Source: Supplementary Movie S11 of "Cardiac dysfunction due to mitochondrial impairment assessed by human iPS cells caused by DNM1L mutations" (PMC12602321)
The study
The authors made iPS cells from two children with DNM1L missense mutations (patient 1 p.Leu406Ser, patient 2 p.Thr586Lys), turned them into heart muscle cells, and compared these with cells from a healthy donor. DNM1L encodes Drp1, a protein involved in mitochondrial division.

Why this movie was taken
It belongs to a set of 15 movies, apparently three cell lines (control, patient 1, patient 2) at five isoproterenol steps (none, 0.03, 0.1, 0.3, 1.0 µM; 5 min at each dose before filming). Isoproterenol was used to induce tachycardia. The caption and frames do not say which line or dose this is; if the set runs line by line, it would be patient 2 before isoproterenol, but this is unsure. Phase-contrast video of cultured cells, no fluorescent marker, one panel, SI8000 system, 4× objective. Recordings were 10 s at 150 frames/s; the movie's playback timing is not stated. Printed scale bar 200 µm.

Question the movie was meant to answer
Do the cells beat, how often, and how fast do they contract and relax?

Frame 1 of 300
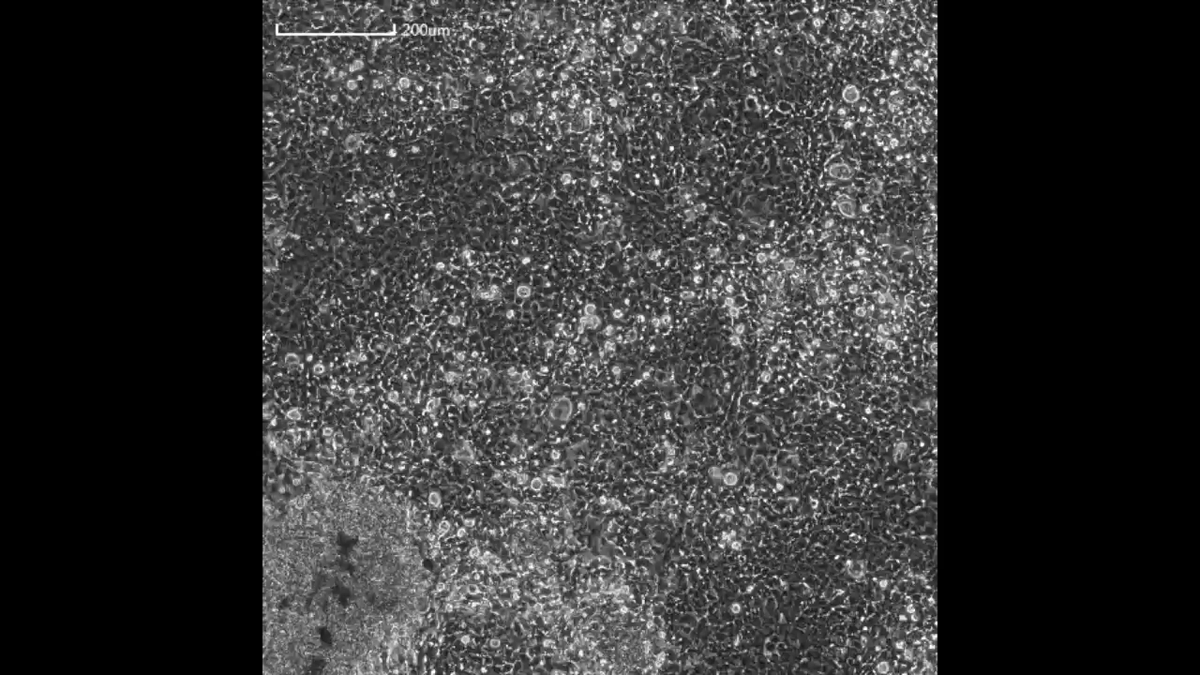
These heart muscle cells form a nearly continuous sheet, packed edge to edge, with phase contrast outlining their borders and granular contents. In cardiomyocytes like these, pacemaker-like cells usually fire spontaneously and gap junctions pass the action potential to their neighbours. Calcium enters through L-type channels and triggers further release from the sarcoplasmic reticulum; it binds troponin, and the sarcomeres shorten. Relaxation follows as SERCA and the sodium-calcium exchanger clear the calcium. Both cross-bridge cycling and calcium pumping consume ATP, much of it mitochondrial, so faulty Drp1, by disturbing mitochondrial division, could weaken contraction or slow relaxation. Isoproterenol would raise the demand through β-adrenergic receptors, cAMP and PKA; whether any is present here is unknown, as is the cell line.

The sheet looks confluent and mechanically connected, so a beat should tug on cells across much of the field. Round, refractile bodies scattered over it are probably dead or loosely attached cells, which would ride passively on the muscle beneath. In one corner lies a finely granular patch with dark gaps, perhaps a thicker or differently composed cell cluster. A single frame cannot tell rest from contraction, and mitochondria are not resolved; beating will have to show as repeated displacement and recoil.

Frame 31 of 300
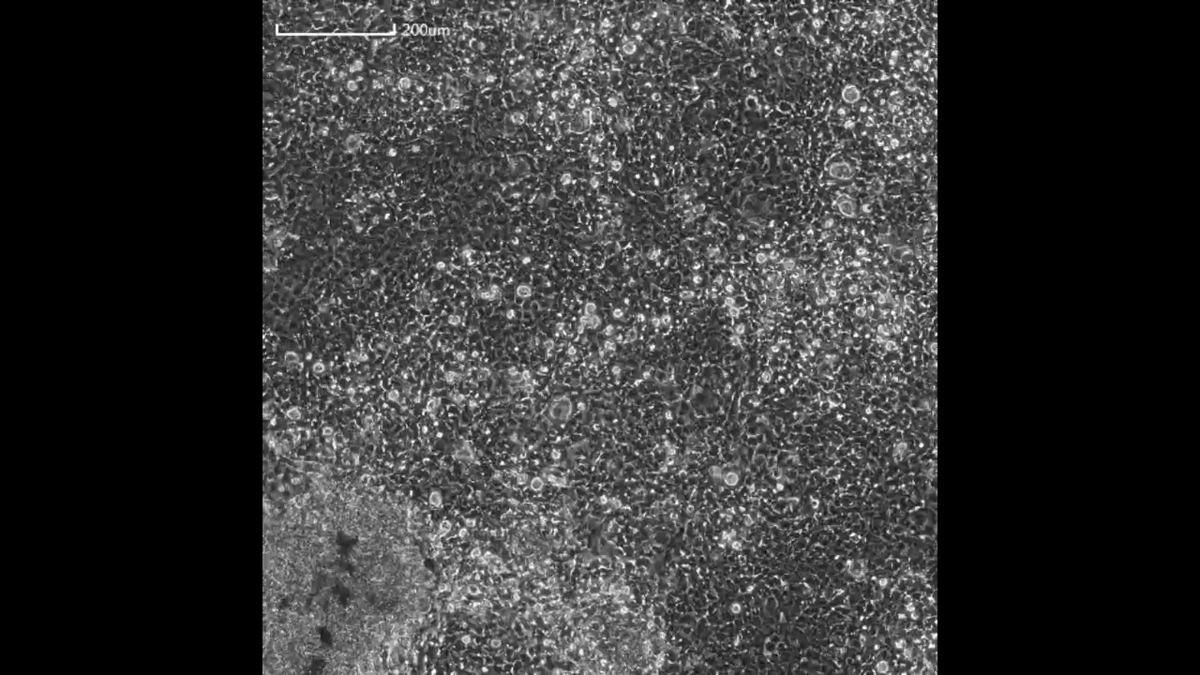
The sheet appears to be starting a contraction after a quiet spell: the cells hold the same positions through frame 26, then shift by frame 31. The displacement is only a few micrometres, but it varies from place to place, so stage drift is unlikely. Cells beside the granular patch move sideways away from it, those above it move upward, and many elsewhere barely move. Active cells in the surrounding sheet are probably shortening and pulling their neighbours through cell–cell junctions, while the dark gaps inside the patch stay almost still, as if it were stiffer, less contractile or evenly pulled.

The long rest followed by a change within five frames fits the fast upstroke of a twitch, when calcium released from the sarcoplasmic reticulum rapidly engages the sarcomeres. Recoil has not yet been seen, so this is a probable first beat; its rate, relaxation and any effect of Drp1 cannot be judged.

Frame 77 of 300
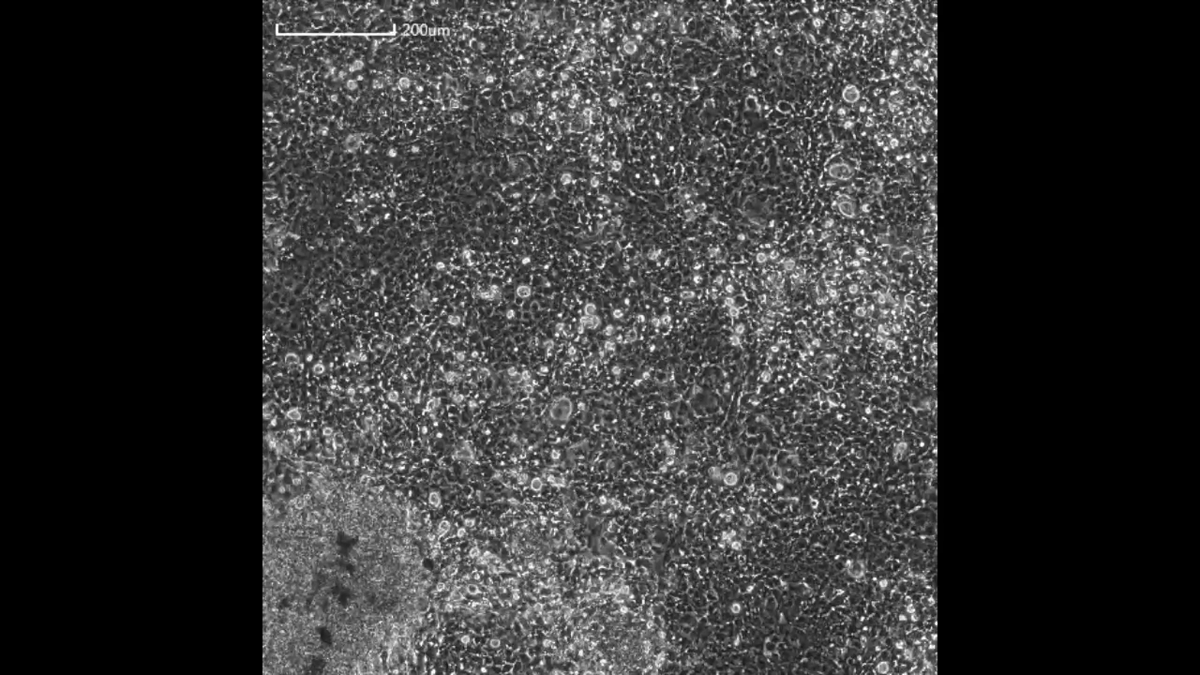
The sheet has contracted fully and relaxed, which makes the shift at frame 31 a real twitch rather than drift. Movement peaks near frame 33, when muscle far above the granular patch has swung about 2 µm toward the middle of the field. Cells beside the patch then slide back toward it by roughly 1–2 µm, and those above it settle downward by about 1 µm, reversing their earlier displacement. All are within about 0.3 µm of rest by frame 39. As calcium falls and leaves troponin, cross-bridges probably detach, and elastic elements such as titin, along with stretched neighbours and matrix, pull the cells back. The patch's deeper gaps move less than 0.5 µm, so it remains mechanically quiet or evenly loaded.

The visible twitch takes about 11–13 frames, about seven of them to peak, and is followed by unbroken diastole through frame 77: no second beat occurs in this interval. There is no sign that relaxation is left incomplete. With only one beat seen and playback speed unknown, neither the rate nor the relaxation time can be compared with normal cells, so this says nothing yet about Drp1.

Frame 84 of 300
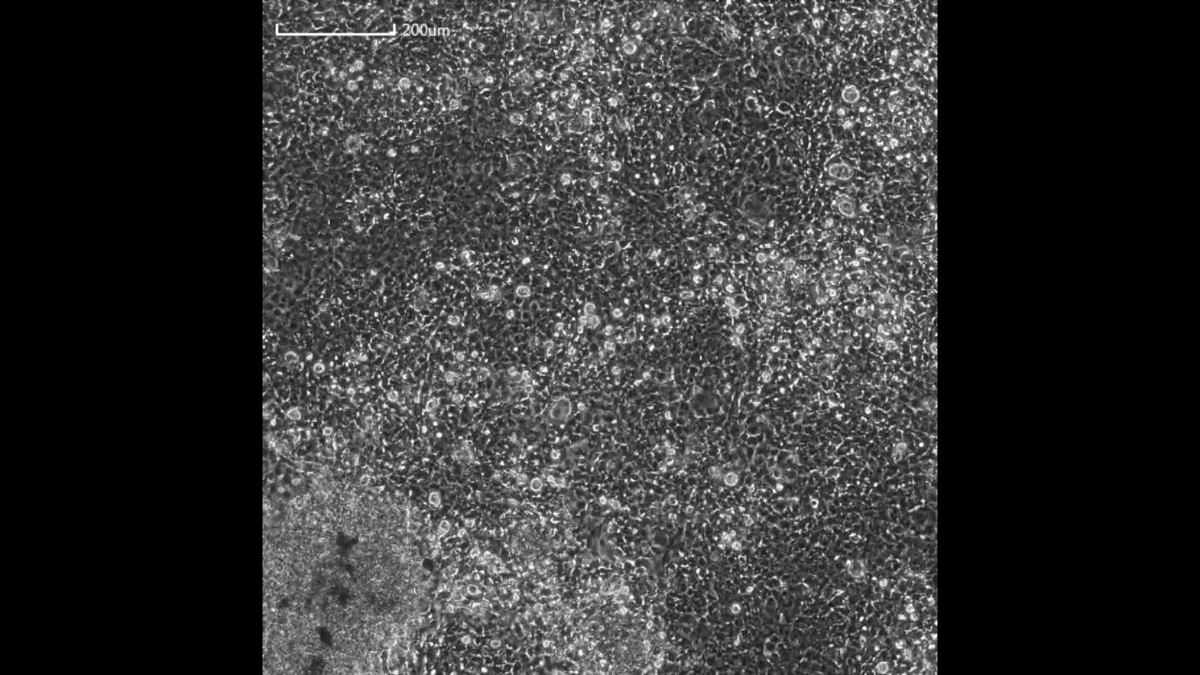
The sheet is starting a second beat. The cells hold their resting positions through frame 81, begin to move at 82, and by frame 84 have made a quick first pull. Muscle far above the granular patch leads, sliding about 1 µm away from the middle of the field, while muscle in the corner diagonally opposite the patch moves about 1 µm inward. Cells above the patch rise about 0.5 µm, and those beside it shift by a similar amount along its border and only just away from it. Opposed movements like these mean strain within the sheet rather than drift: calcium has probably begun to engage sarcomeres in several places almost at once, and regions that develop more force stretch their neighbours.

The two onsets, at frames 26 and 82, are 56 frames apart, with most of that spent at rest. That fits slow spontaneous pacing, in which pacemaker currents and calcium cycling gradually bring the membrane back to threshold. If the 300 frames span the 10 s recording, this interval corresponds to about 32 beats per minute. Two onsets cannot establish regularity, isoproterenol dose or a Drp1 effect.

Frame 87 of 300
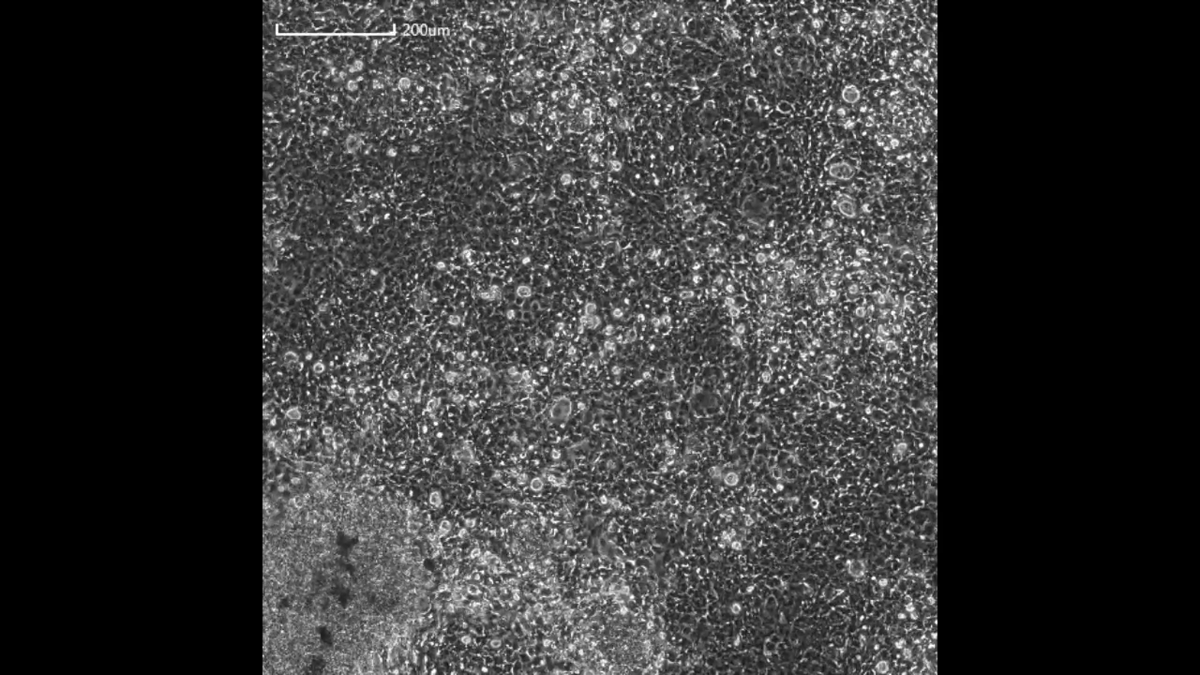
The sheet is still contracting, but the pull has changed its distribution. The gap at the granular patch's edge and the cells beside it now move away from the patch, the gap by about 1.5 µm since frame 84, as in the first beat. Muscle far above the patch, which went outward first, has reversed and crossed back through its resting position, while muscle in the corner diagonally opposite the patch stays pulled about 1 µm inward. The gaps deeper inside the patch stay within about 0.5 µm of rest, so the force reaches the border but is resisted or balanced within.

A reversal in one region while others still gain is unlikely to be relaxation. More likely, the early-moving muscle is being drawn back by neighbours whose force is still rising. In other hiPS-cardiomyocyte sheets, excitation evokes contraction after delays that differ from place to place (PMC7511828), which would produce such a shifting balance. Calcium is probably still bound to troponin here. If the 300 frames span 10 s, this is about 0.17 s after onset. Relaxation of this beat, and any effect of Drp1 on it, remain unseen.

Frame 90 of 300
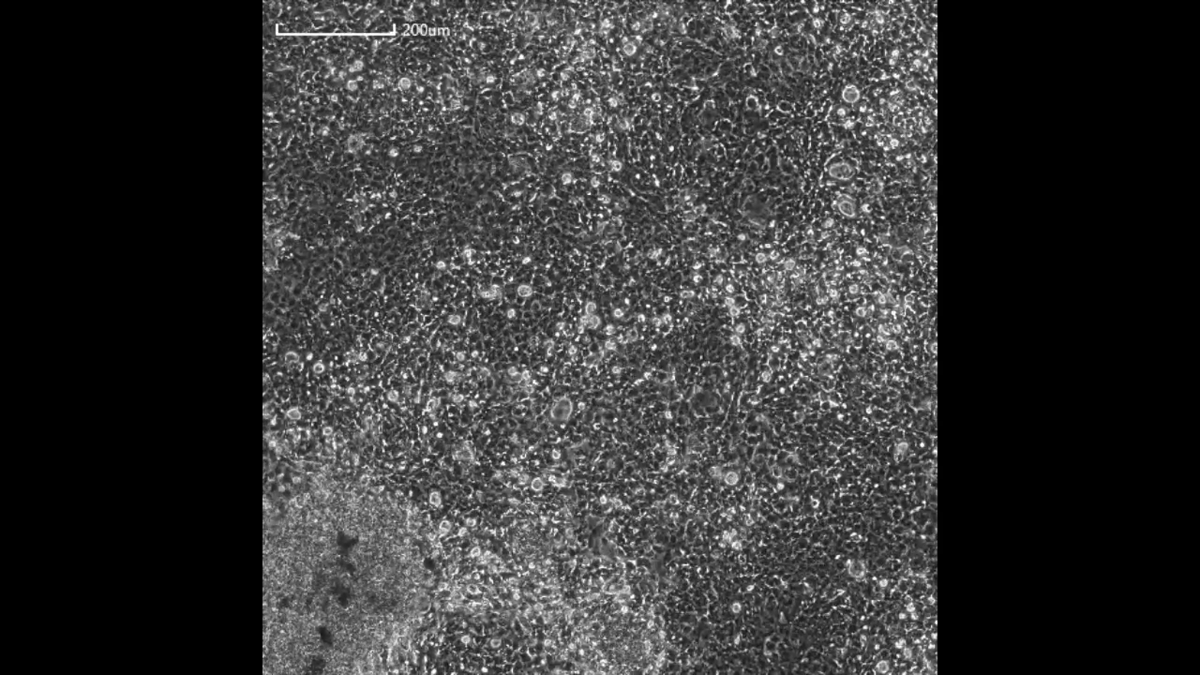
The sheet passes the peak of its second beat in these frames and is just beginning to let go. Muscle far above the granular patch swings on by 1–3 µm toward the middle of the field, furthest at frame 89, and has eased slightly by 90. Muscle on the far side of the field, opposite the patch, slides about 1 µm in the same sideways direction. The gap at the patch's edge is also furthest out around frames 88–89, about 2 µm from rest, and has started back by 90. Other regions move differently or hardly at all, so this is internal strain rather than drift.

The beat therefore has two stages: a quick first pull, and a larger swing that peaks about seven frames after onset at frame 82. The second stage is too late to be explained easily by conduction alone: in comparable sheets excitation travels at about 0.2 m/s (PMC7511828), enough to cross this field of roughly 1.1 mm in a few milliseconds. Regional differences in how fast force rises and falls, or passive tugging between neighbours, are likelier. Neither can be tied to Drp1.

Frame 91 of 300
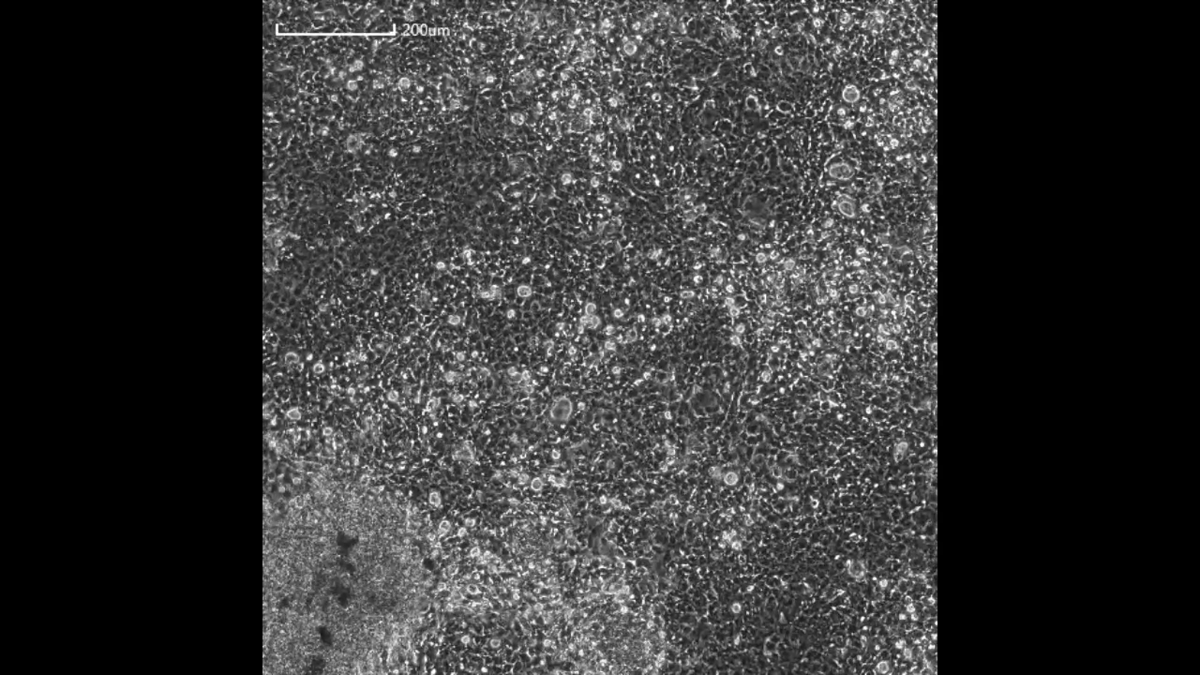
The sheet is now relaxing quickly from its second beat. In this one step, muscle far above the granular patch moves back by about 0.5–1.5 µm, undoing much of its swing toward the middle of the field. The gap at the patch's edge recoils about 1 µm toward the patch, while the deeper gaps stay put. Cells in the middle of the field ease by about 0.5 µm. Average displacement across the sheet nearly halves, so recoil is widespread rather than confined to one region.

The border and the distant muscle let go together, within a frame of each other. Falling calcium is probably letting cross-bridges detach across the sheet, and stretched junctions and matrix draw the cells back. Such near-synchronous release suggests that relaxation is better matched between regions than the build-up of force was. The average speed of this recoil is about as high as that of the first pull, so nothing here looks like a slow release; without a control, that cannot be judged as normal or slowed.

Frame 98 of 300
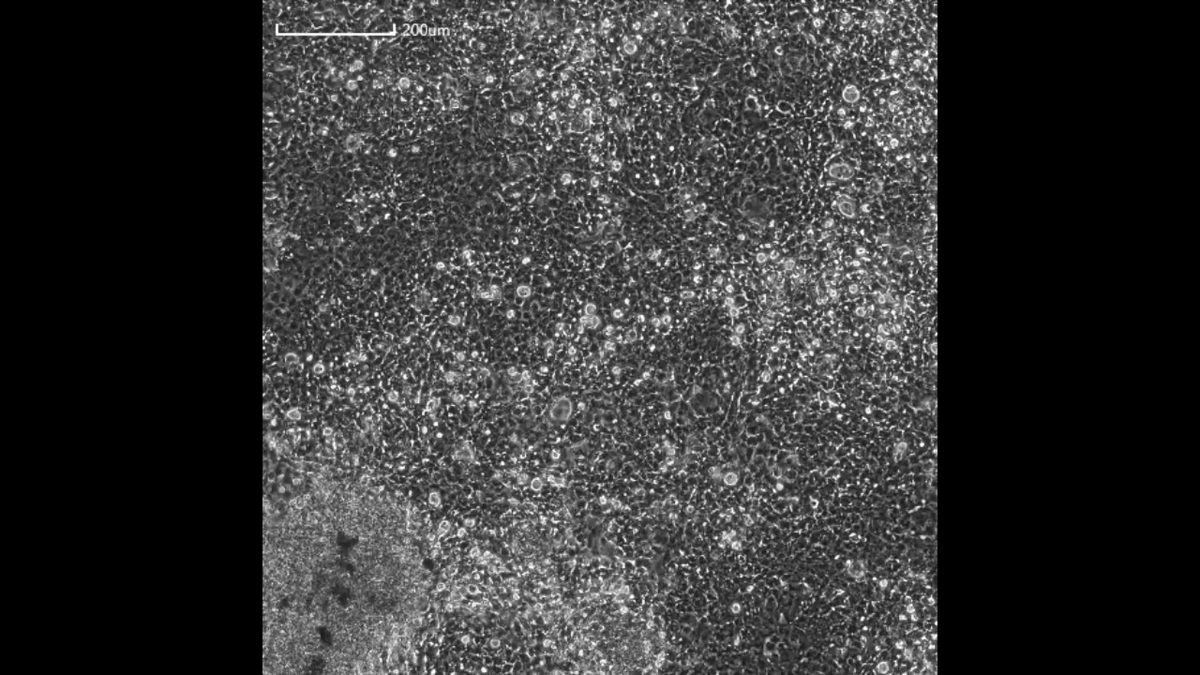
The sheet is finishing the relaxation of its second beat and settling into diastole. Muscle in the region far above the granular patch eases back the last 0.5–1 µm, mostly by frame 93, and I can see no consistent movement from frame 95 to 98. The cells beside the patch and the gap at its edge also come to rest, with no new outward pull. What remains after frame 93 is a creep of about 0.2 µm, at the limit of what can be judged, so nearly all of the recoil was over by then.

Calcium has probably fallen far enough for most cross-bridges to detach, leaving the sheet near its elastic resting length. From frame 82, the second beat's visible movement lasted roughly 11 frames, similar to the first. If 300 frames span 10 s, that is about 0.3–0.4 s. The small final creep could be late calcium extrusion or simple elastic settling; without a control neither normal nor slowed relaxation can be claimed, and Drp1 cannot be implicated.

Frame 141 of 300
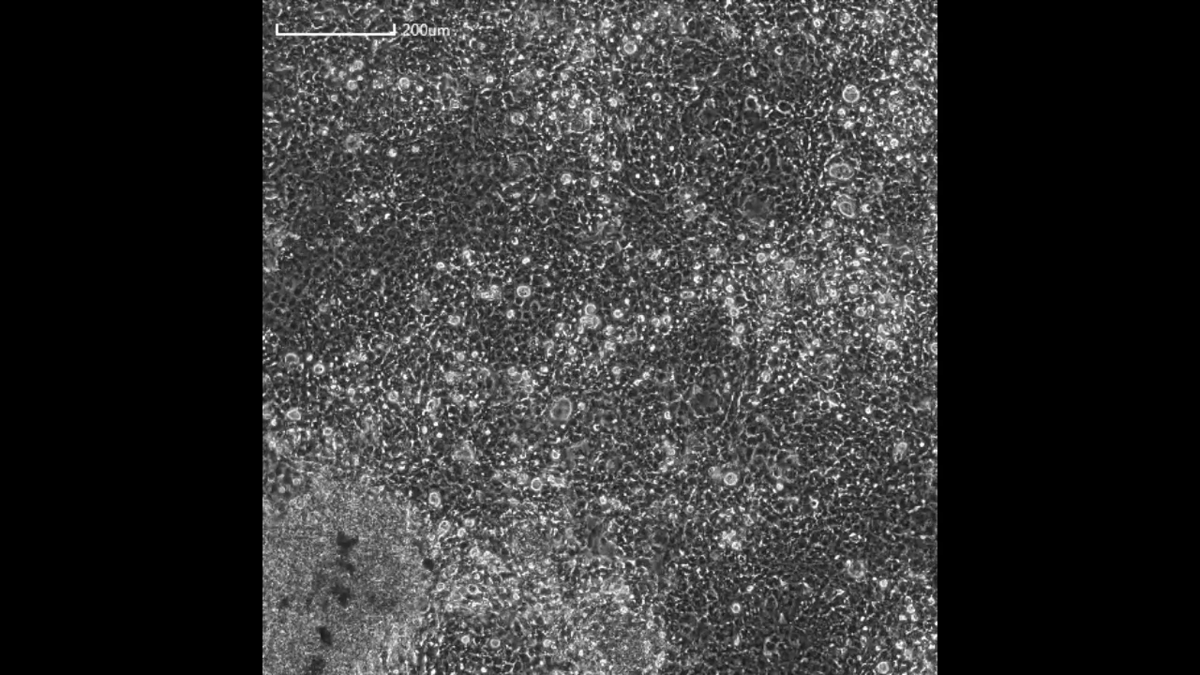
The sheet is at rest throughout frames 98 to 141: cells around the granular patch and in the muscle far from it keep their positions to within about 0.3 µm, with no coordinated pull or further recoil. This supports the earlier reading that the second twitch had relaxed by frame 98. Calcium is probably near its diastolic level and few cross-bridges are pulling, while pacemaker currents or spontaneous calcium release may be bringing the membrane back toward threshold.

The first spacing of 56 frames would put a third beat at about frame 138, but none has come. No brief twitch hides in this interval either: earlier beats shifted the sheet by 1–3 µm for about 11 frames, and nothing comparable occurs. The third beat is therefore slightly late, a first hint that the rhythm is not perfectly regular, perhaps because diastolic depolarisation is slower this time. Outwardly complete relaxation does not exclude subtler calcium or energy defects from altered Drp1.

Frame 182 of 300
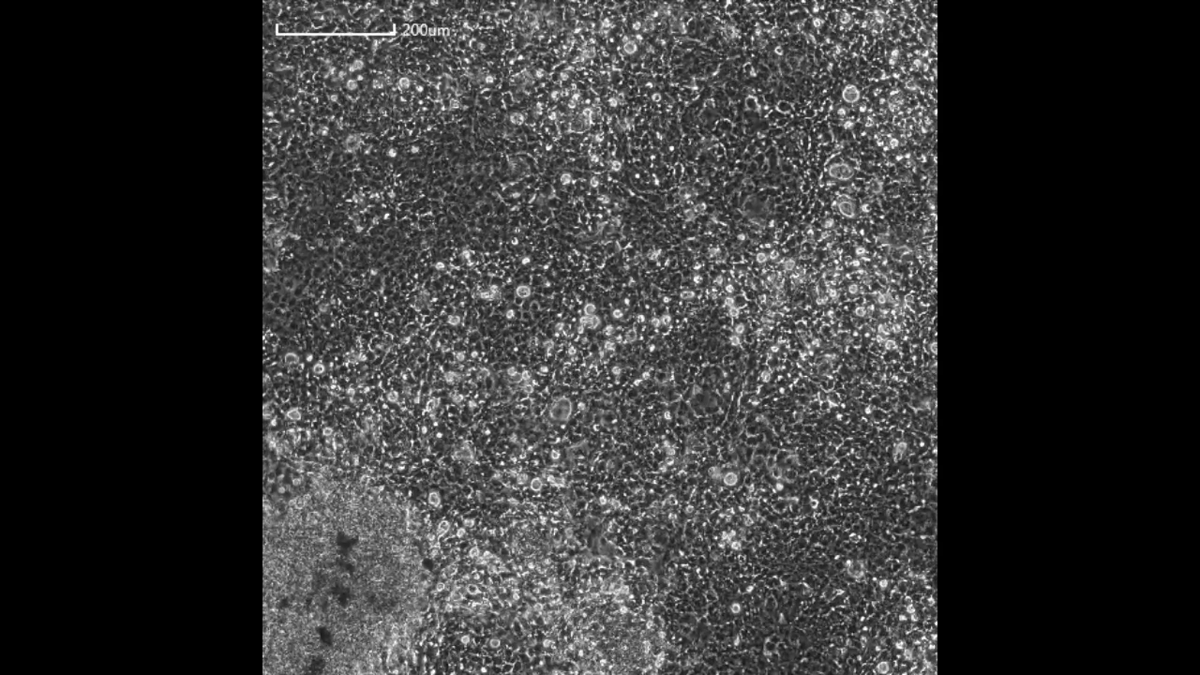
The sheet stays in diastole through frame 181, and a third beat begins at frame 182. Until then, cells beside the granular patch, those above it and the muscle far from it hold their resting positions to within about 0.4 µm. At frame 182 a small shift appears across much of the sheet, mostly 0.2–0.4 µm and up to about 1 µm, with muscle far above the patch edging away from the middle of the field, the same first move as in the second beat. Calcium is probably just starting to engage the sarcomeres; a single weak step needs confirmation.

The pause since frame 82 is 100 frames, nearly twice the first interval of 56, with no beat in between. If 300 frames span 10 s, the rate has dropped from about 32 per minute to 18, so my first estimate did not hold. Slow or irregular pacemaker depolarisation, or an impulse that failed to reach this field, could each lengthen the pause. So slow a rhythm gives no hint of strong β-adrenergic drive, but the frames alone cannot exclude isoproterenol or reveal a Drp1 effect.

